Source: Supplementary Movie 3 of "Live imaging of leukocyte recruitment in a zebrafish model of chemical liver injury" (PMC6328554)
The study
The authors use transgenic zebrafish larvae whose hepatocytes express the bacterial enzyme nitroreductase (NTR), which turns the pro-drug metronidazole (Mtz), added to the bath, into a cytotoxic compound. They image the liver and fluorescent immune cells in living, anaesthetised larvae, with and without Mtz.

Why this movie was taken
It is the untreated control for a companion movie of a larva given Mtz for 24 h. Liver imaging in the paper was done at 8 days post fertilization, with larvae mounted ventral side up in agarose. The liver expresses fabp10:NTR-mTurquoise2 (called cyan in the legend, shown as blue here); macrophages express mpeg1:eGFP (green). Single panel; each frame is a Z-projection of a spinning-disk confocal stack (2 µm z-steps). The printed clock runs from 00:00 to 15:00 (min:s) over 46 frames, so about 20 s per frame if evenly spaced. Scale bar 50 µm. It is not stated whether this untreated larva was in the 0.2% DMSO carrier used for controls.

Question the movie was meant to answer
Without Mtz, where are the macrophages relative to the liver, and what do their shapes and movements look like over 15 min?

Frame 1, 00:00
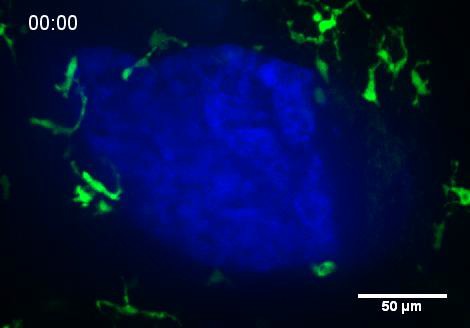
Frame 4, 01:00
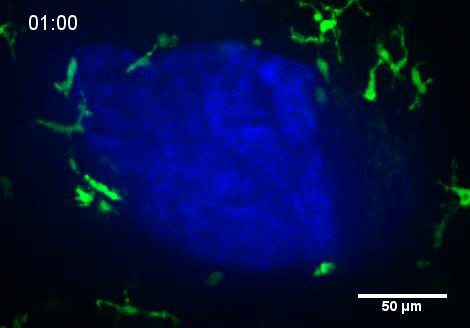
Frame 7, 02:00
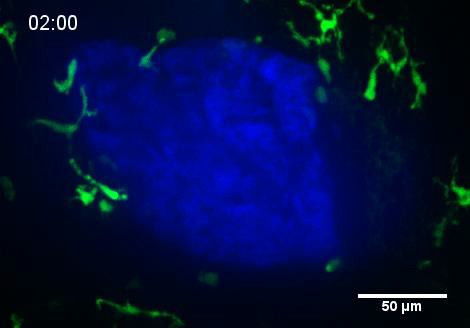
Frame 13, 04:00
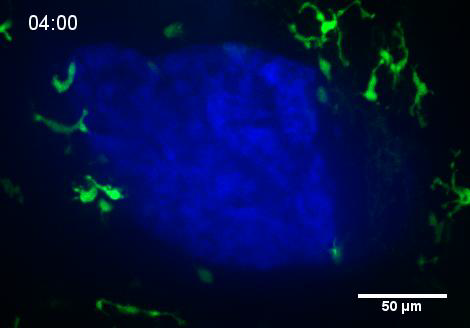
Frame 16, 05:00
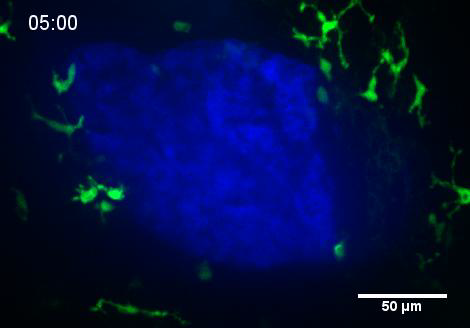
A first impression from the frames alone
A macrophage leaves its inner end behind on the liver edge and then starts sustained travel. Frames: the link between the rounded body and its inner end thins and disappears by about 03:00. The inner end remains as a small isolated spot that dims over the next two minutes or so, without rejoining the body. The rounded body barely shifted while linked, but afterwards travels roughly 40 µm along the outside of the rim by about 12:20. The notes raised a shed fragment but did not link it to the later journey. Inference: losing a rear adhesion may have released the cell, leaving a cytoplasmic fragment. Two cells parting, with one going deeper, would look similar.

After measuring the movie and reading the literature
Two touching immune cells probably part beside liver
In one event in one healthy fish larva, a green thread joining a round immune cell to a brighter piece lying over the liver gives way; the round cell pauses and later travels off, while the piece slides further over the liver and fades, more like a second cell going out of view than a fragment left behind.

What cannot be tested comes first: there is no nuclear label and no unprojected stack, so whether the piece left over the liver is a cell or a fragment is inferred. This is one event in one larva.

Along the upper rim of an undamaged liver, a dim rounded macrophage is joined by a beaded thread to a brighter branched piece overlying the hepatocytes. The join is there in eight frames and gone in the ninth, between 02:20 and 02:40. The body later travels almost 40 µm along the outside of the rim. Parting and journey are real.

Their connection is weak. The body was already shifting while linked, 5.7 µm, partly shape change. In the 80 s after parting it moved 2.5 µm. The best-fitting speed-up is at 04:10, with 03:00 to 05:30 allowed, so a short delay remains possible, but nothing shows that parting caused departure.

The piece does not behave like a scrap. It covers about 133 µm2 and starts with as much green as the body. It fades before and after parting, and the body gains nothing. It moves 9.4 µm further over the liver, measured without drift correction; uneven dimming could add to that. Its half-life after parting is 1.1 min, close to the 1.0 to 1.2 min of the one other macrophage measured while it travelled along the liver edge, though that cell brightened again midway. Links between neighbouring green bodies come and go on the left flank, and the same body joins a rim cell for one frame.

Several results go against two cells. The thread is continuous and beaded. The brightness difference between the halves overlaps other cells. In the treated larva, one cell appears broken into beads and then closes up, so a single cell's neck can vanish from view.

I favour two macrophages parting, one leaving along the rim and one passing out of view, at about 65%; one cell losing its rear is about 20%, and about half of that would include release.

No repeat appears in the one other macrophage movie; neutrophil movies cannot test it. The paper reports location and counts only. Fly blood cells joined by a strand and then separating are the nearest opened parallel. Patrolling macrophages in healthy larval liver are known. This is probably an ordinary event.

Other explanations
A. One macrophage loses its attached rear end: about 20% in all, of which about 10% with release causing the journey. For: continuous beaded thread, later travel, single cells in Movie 4 that look broken, delay interval reaching down to about 30 s. Against: cell-sized bright piece that moves, flat body signal, slower body in the next 80 s. Untested: nucleus. B. Very thin neck below detection, one cell never broken: about 4%. For: Movie 4 example. Against: the gap keeps widening to tens of µm and the piece never rejoins. C. Late division, two daughters parting: about 3%. For: beaded bridge. Against: unequal brightness and shape; no division seen. D. Contact repulsion, a version of the two-cell explanation in which contact causes the travel: about 5%. For: the two move apart. Against: a pause instead of prompt departure; n = 1. E. Drift, bleaching, splice or compression: about 3%. Against: green shifts at most 0.35 px, about 4% loss of whole-frame green, even frame differences.

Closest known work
Nearest opened: PMC4398973 (selected passages), Drosophila hemocytes in vivo touch, form a linking actin fibre and separate with repulsion. Same: two macrophage-like cells joined by a strand part. Differs: fly embryo; movement away coincides with separation, whereas here the body pauses. PMC10431918 (opened, passages): mouse neutrophils need uropod detachment to leave the vessel wall; same release idea, different cell, site and inflammation. PMC6904306 (opened, passages): review, macrophages in control zebrafish larval livers constantly patrol; no parting described. Not opened: PMC9023195 (migrasomes, abstract; far smaller than this piece by general knowledge), PMC7806483 (neutrophil trails, abstract). Left as new: only one example at the zebrafish liver rim, with no mechanism shown.

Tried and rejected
Blue-channel drift correction, dropped: green does not share its 2 px jumps; the piece was retracked on uncorrected green. The 0.8 min half-life from a shrinking mask, replaced by 1.1 min. The apparent fall in body signal from 20,300 to 13,000 was largely the mask including the link; fixed aperture is flat. Local thickness against brightness, uninformative. Brightness ratio, overlaps other cells and merged clusters, so not decisive. First run of a check failed and was corrected in a check. Body track after frame 35 discarded.

